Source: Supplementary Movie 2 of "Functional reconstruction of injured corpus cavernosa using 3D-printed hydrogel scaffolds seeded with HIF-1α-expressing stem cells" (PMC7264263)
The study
The authors 3D-print porous hydrogel scaffolds from methacrylated hyaluronic acid and methacrylamide-modified gelatin, coat them with heparin by alternating layers with poly-L-lysine, and seed them with rabbit muscle-derived stem cells (MDSCs). Some MDSCs carry a lentiviral mutant HIF-1α gene, others an empty vector. The scaffolds are tested in culture, in mice and in rabbits with injured penile erectile tissue.

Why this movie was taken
It is part of the culture tests of how cells behave on the heparin-coated scaffold. The supplement calls it a cell migration movie. It is a single panel: green cells over a grey image, probably transmitted light. The green is probably GFP, which the paper uses to label transfected MDSCs, but the paper does not say so for this movie, nor which MDSC group is shown. No clock or scale bar is visible in the first and last frames; the frame interval, total duration and scale are not given.

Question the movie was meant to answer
How do the cells behave on the heparin-coated scaffold over time, including whether and where they move, and how are they distributed?

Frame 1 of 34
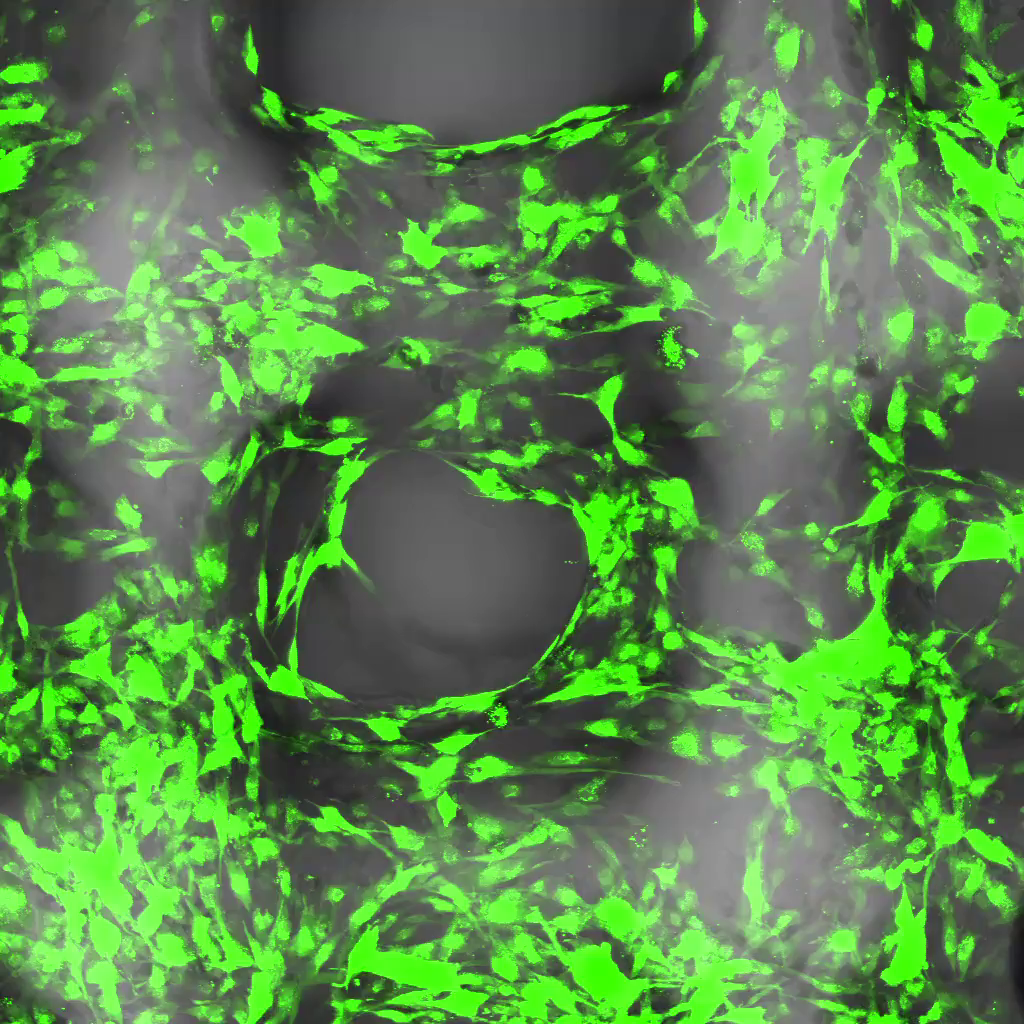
Muscle-derived stem cells have colonised a printed hydrogel lattice whose crossing struts leave open pores for medium and, in an implant, for tissue ingrowth. Gelatin offers integrin-binding sites and hyaluronic acid can engage CD44, while the heparin layered over poly-L-lysine can hold growth factors near the cells. On such substrates, mesenchymal-type cells usually crawl by extending actin-driven protrusions, gripping through integrins and pulling the rear forward with myosin. The movie asks whether these cells move here, and along which routes; HIF-1α status is not given, so it cannot show the effect of that gene.

The cells are already attached and spread, so this is not the moment of seeding. Many are spindle-shaped or multipolar with tapering processes, and the labelled cells, probably GFP-expressing, crowd into dense patches on some struts but lie sparsely on others. Around the pores they stretch along the curved rim, consistent with contact guidance by the edge, and leave the openings almost empty; one process projects into the central pore. Softer-focused cells suggest occupation at several depths. A few cells have broken, granular signal, perhaps from vesicles or dying cells. Shape suggests motility, but only later frames can show it.

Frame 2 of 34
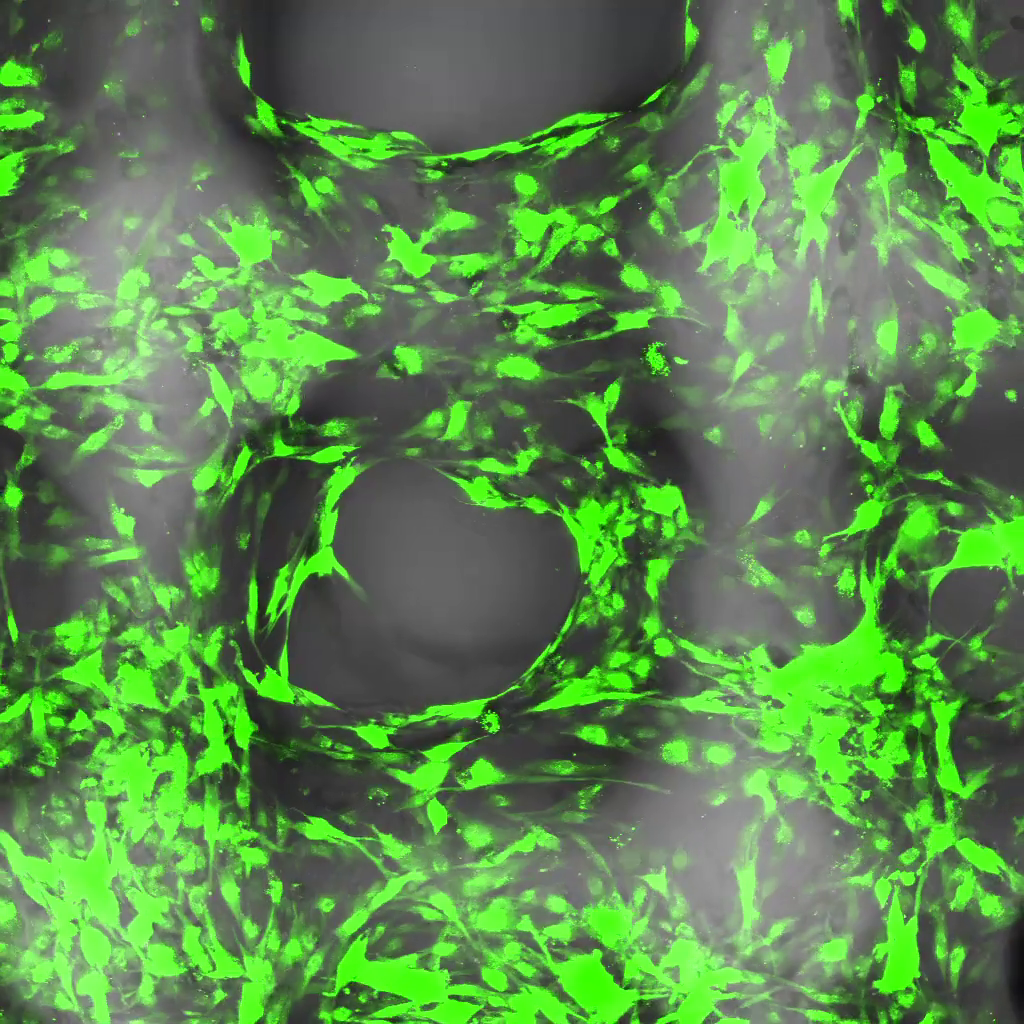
The stem cells are adjusting protrusions and contacts faster than they are relocating. Nearly everything, pore rims included, shifts together between these frames, so that shared displacement is scaffold or stage drift and not migration. On the strut above and beside the central pore, what looked like one multipolar cell now shows a fork, and a dark seam sets off its second prong as a dimmer, more granular body. The fork is therefore probably two neighbours that lay against each other and are starting to part, not one cell growing an arm. On the sparse right-hand strut, a spindle cell shows a longer process running up from its body. Actin-driven extension probably underlies it, though a shift in focus could also make a process look longer.

The rim cells keep their stretched alignment and the process in the central pore persists, suggesting stable adhesion there. The granular cell on the upper strut stays in place and granular, consistent with a damaged or dying cell.

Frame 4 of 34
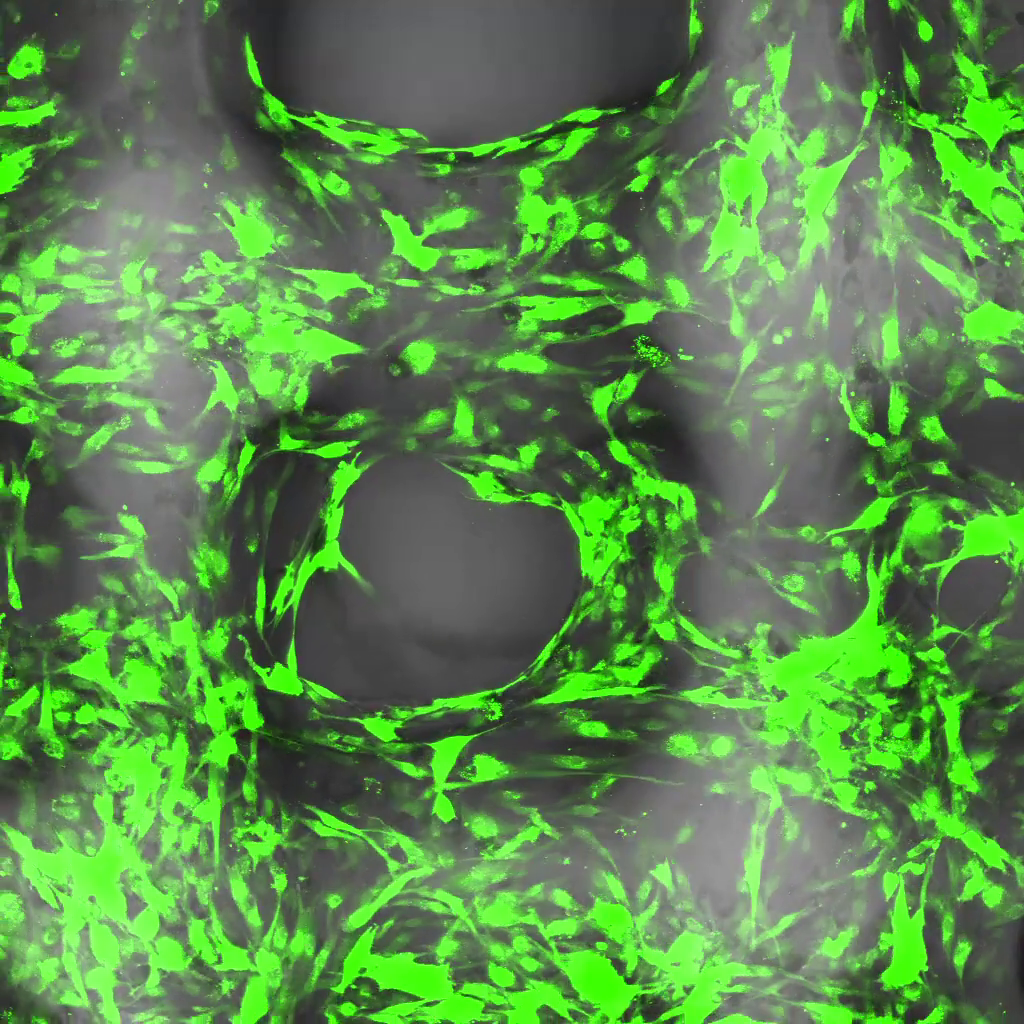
Some of the stem cells are now moving along the lattice rather than only changing shape, although the dense patches and rim cells mostly shift with the scaffold's drift. On the sparsely covered strut right of the central pore, a granular cell advances in two successive steps, farther than the drift explains, toward the next strut edge. If this is the same cell throughout, its granules are compatible with a living, migrating cell, so granularity alone no longer supports my suggestion of damage. The granular cell higher up has also spread wider, which crawling or break-up could explain.

Above and right of the pore, the fork has resolved into two cells: a bright one tapering down to a chain of elongated neighbours, and a dimmer granular one lying beside its upper end. Below the pore, a rim-side cell pushes down between its neighbours, while the side arm of the cell it covers remains as a separate, dimmer spindle. Contacts between touching cells are thus being rearranged, probably by local protrusion and release. The main pores remain largely empty, though the process in the central pore has begun to reach slightly farther.

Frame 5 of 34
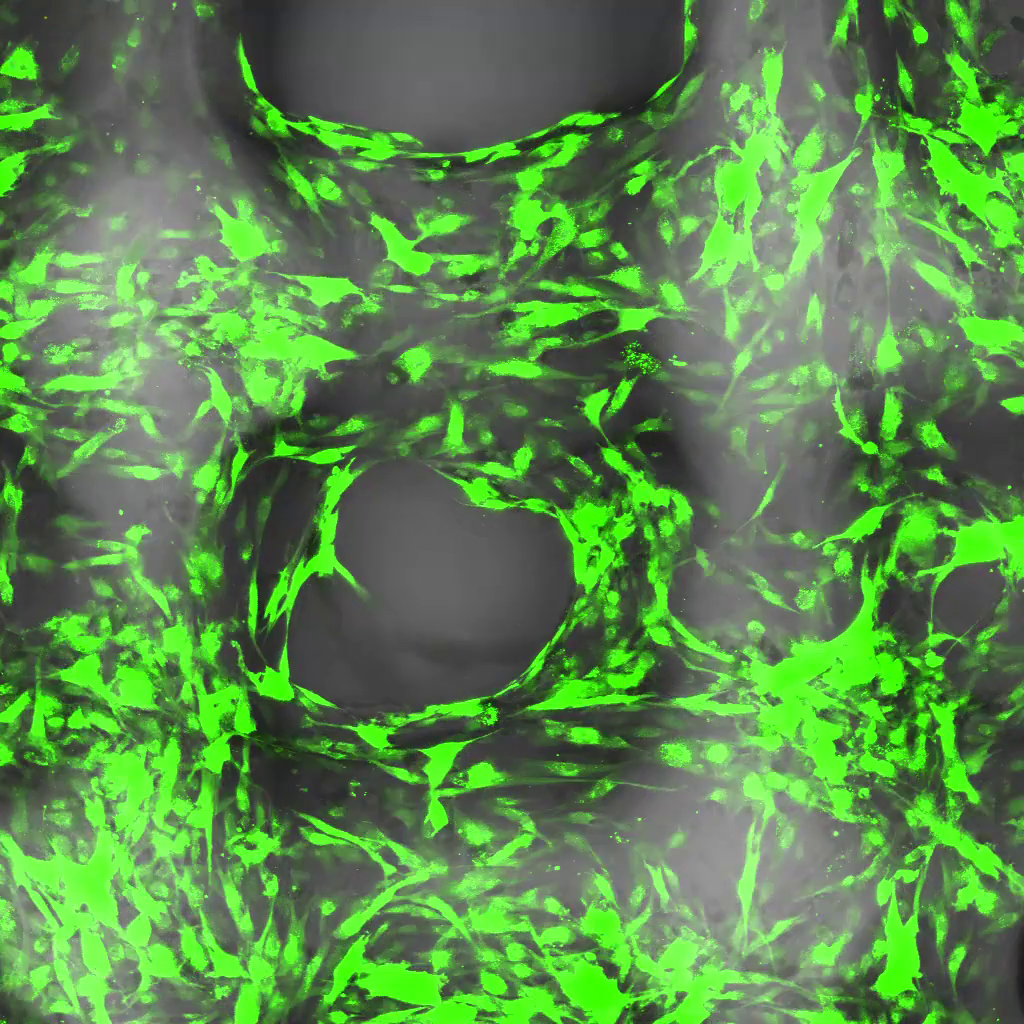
The stem cells continue to crawl as individuals over the hydrogel while most of the population keeps its grip. On the sparse strut right of the central pore, the granular cell advances again in the same general direction, with its sideways movement running against the scaffold's drift. Its repeated steps look like persistent migration, probably sustained by polarity that keeps actin assembly on one side, and they further weaken the idea that granular cells are dying.

On the opposite side of the pore, another granular cell stretches into a long, straight spindle as its lower end extends and its upper end stays nearly fixed, suggesting a protrusion anchored at the rear, although a focus change could contribute. Above and right of the pore, the bright cell of the former fork and its granular partner are now clearly apart, while the bright cell still reaches the chain below through a thin tail.

Rim cells mainly follow the drift, consistent with stable adhesion at the edge.

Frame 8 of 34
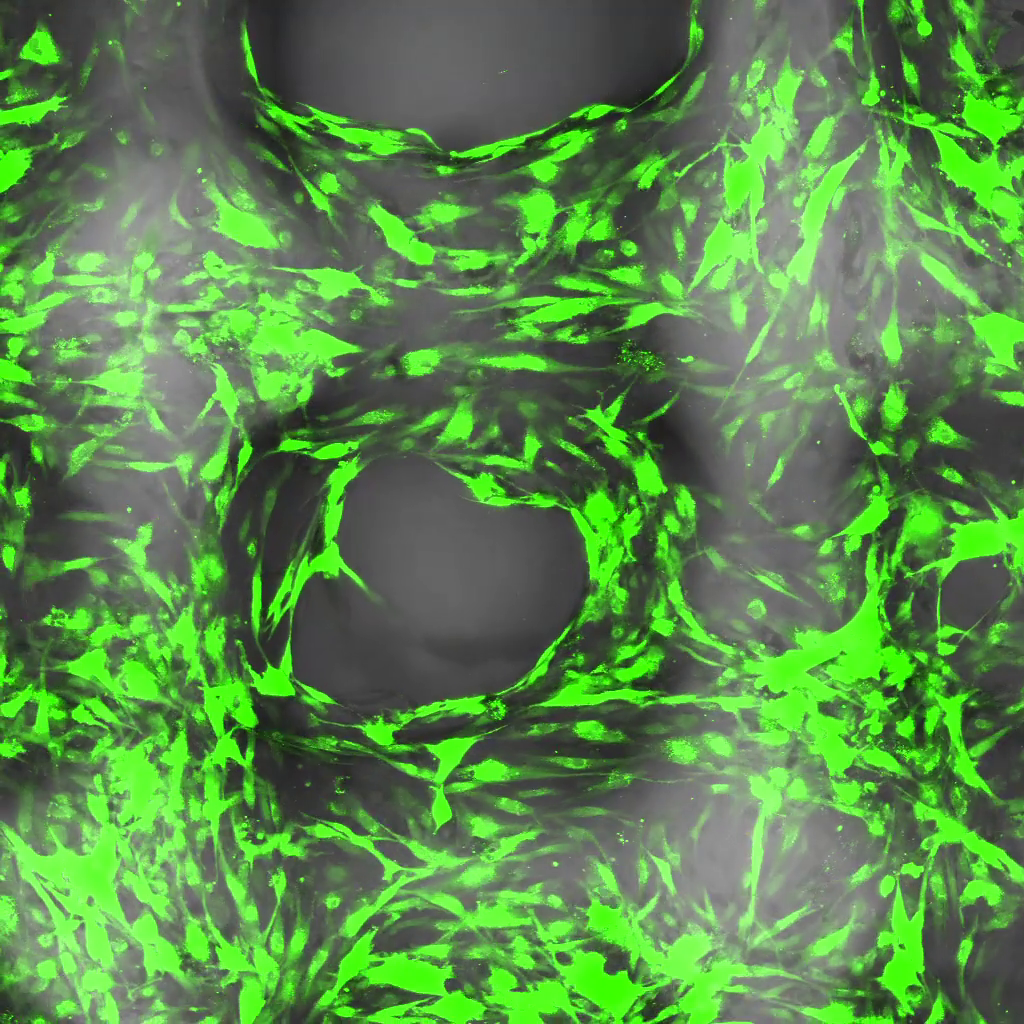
The stem cells are elongating and lining up along the struts and around the central pore, with no crossing of the main pores. Above and right of the central pore, the bright cell extends down its thin tail to the chain of cells and draws its body after it, leaving branched processes behind, so the retained contact probably gave it a track to pull along. The broad cell at the lower end of that chain meanwhile pulls free of the neighbours beneath it.

Between the two main pores, two multipolar cells lose side arms and become smoother spindles, consistent with protrusion narrowing to one axis as myosin retracts the rest. On the right strut, a thin cell's upper tail becomes blunt, probably rear release, while the separate rounded cell at its lower tip flattens and sends out a pointed process.

The cells lining the central pore's right side shift outward slightly more than those on its left. Collective traction may be pulling them, but slight scaffold deformation or a focus change could contribute. The process projecting into that pore continues to lengthen a little.

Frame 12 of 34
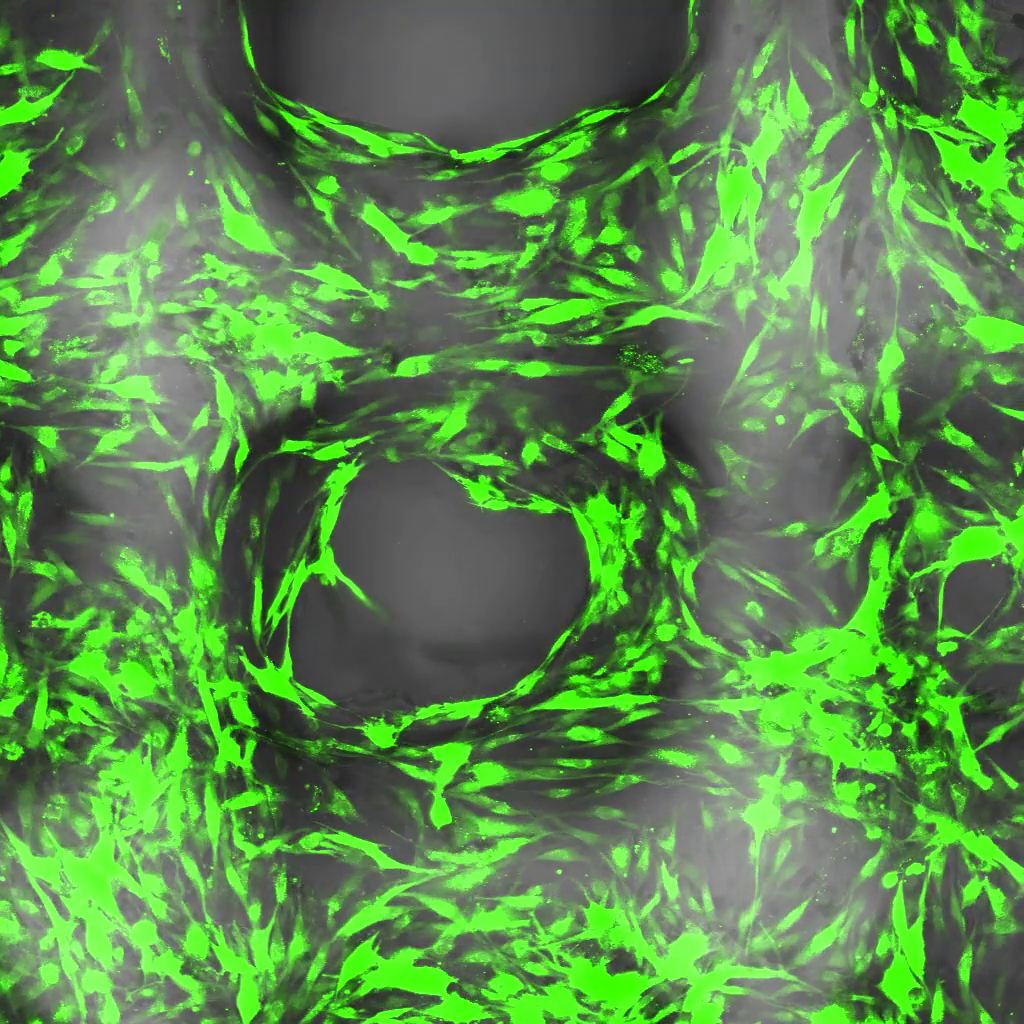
The stem cells become more stretched and more parallel, while individuals still change places. Isolated labelled cells are now clearly longer for their width than at the start, and those above and below the central pore lie increasingly along its curve, so elongation and alignment are building together, probably through edge guidance and neighbour contact. Above and right of the pore, the broad cell that had pulled free sends a long process upward, follows it, and becomes compact beside the bright cell of the former fork, with several thin processes pointing up. It climbs back toward its neighbours rather than merely shortening, so traffic on this strut runs both ways.

On the right strut, the teardrop-shaped cell draws out a tapered process but hardly moves its body, while a thin granular cell below reaches up toward it. At the lattice's upper left, a triangular cell holds its shape, then quickly becomes a horizontal spindle, probably by repolarising.

The granular cell on the upper strut makes no net progress, making damage or arrest plausible for it. The rim shows no further widening, but the process projecting into the central pore has lengthened by about a third, consistent with an active protrusion, although its blurred tip means tilt into focus could add to it.

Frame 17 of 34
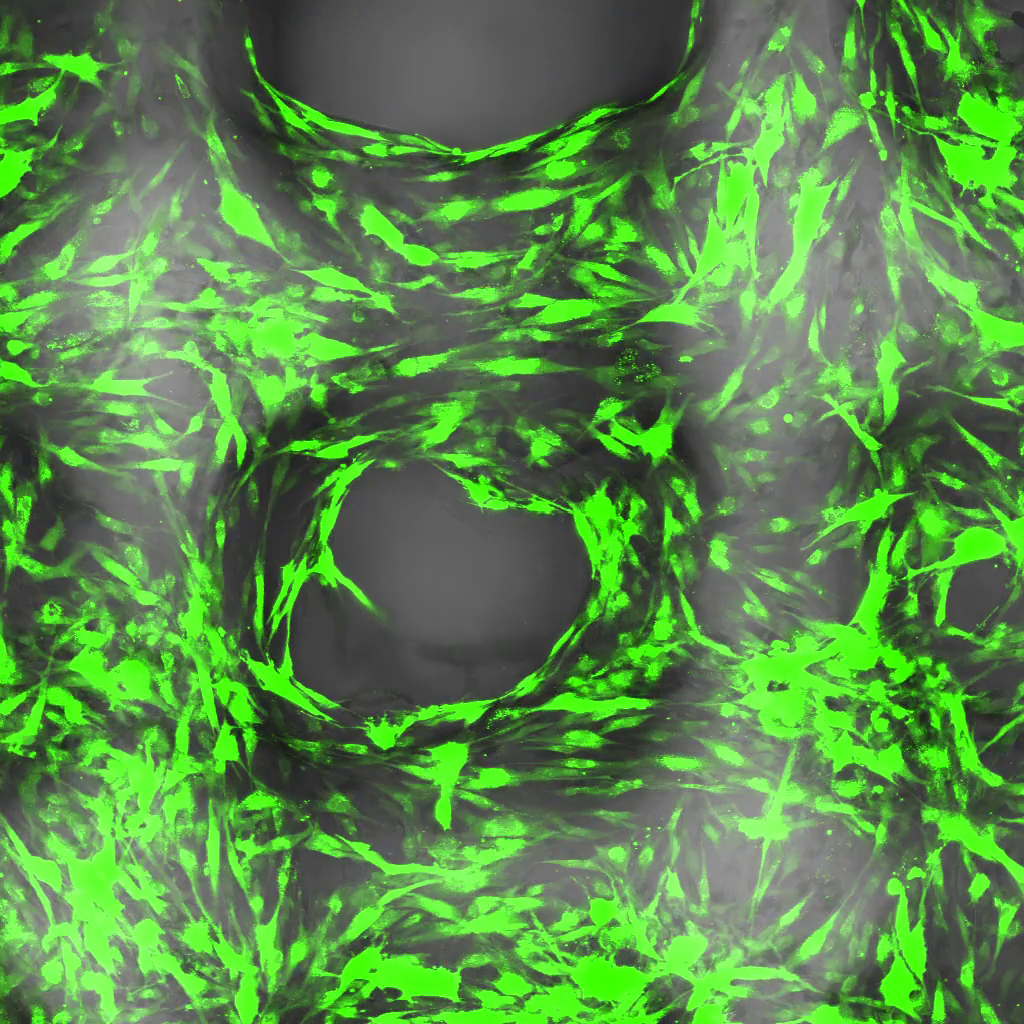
The stem cells hold their new elongation while contacts between neighbours keep changing. Above and right of the central pore, the compact cell broadens and puts up thicker processes as the slender cell of the former fork comes to lie against it, so the arm it seems to gain toward the rim is mostly that neighbour. The granular partner of the old fork rounds up and loses its long tail. On the right strut, the thin cell extends down onto the teardrop-shaped cell, which contracts, and the two now form one oblique line with a new branch at the upper end; contact, rather than a crossing of the gap below, is what changed.

On the lower right strut, a star-shaped cell shows a long process above it, either its own arm or a second cell lying across it. The spindle at the upper left becomes multipolar again, so its alignment was transient.

The granular cell on the upper strut stays put as its signal separates into coarser spots. This favours degeneration, although enlarged vesicles remain possible. At the top of the central pore, a faint cell has appeared on the bare stretch of rim, and the process inside the pore reaches a little farther without bridging it.

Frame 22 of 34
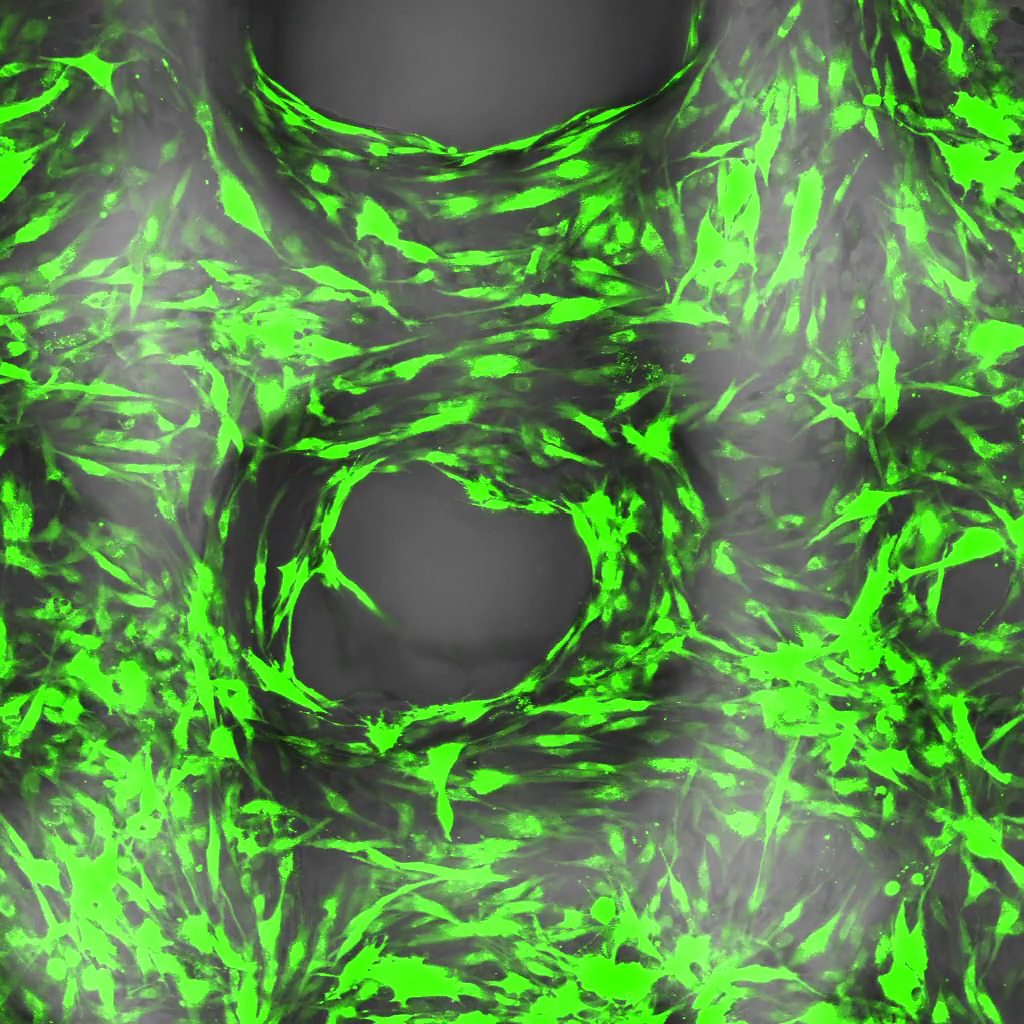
The stem cells keep exchanging contacts with their neighbours, and the sparse strut right of the central pore is filling with labelled cells. On the lower right strut, the star shape resolves into two cells: a long column slides down past a compact neighbour, which stays behind. The earlier long process was therefore probably part of the column, gliding over another cell. Above and right of the central pore, the compact cell and the slender neighbour against it close up from a V into one bright star whose borders can no longer be told apart, so the rim-directed arm was not simply withdrawn.

The bright cluster on the right strut replaces some rounded margins with pointed processes, so cells within dense patches also remain protrusive.

The granular cell on the upper strut scatters into two groups of smaller, fainter spots without advancing, which strengthens the case for degeneration, though loss of focus could add to it. Just below it, the granular partner of the old fork sends a process up toward those spots. At the top of the central pore, rim cells extend from both sides toward the faint cell between them, so the lining there is closing. The process in the pore gains slightly more length and is now about twice as long as at the start, yet still ends in open space.

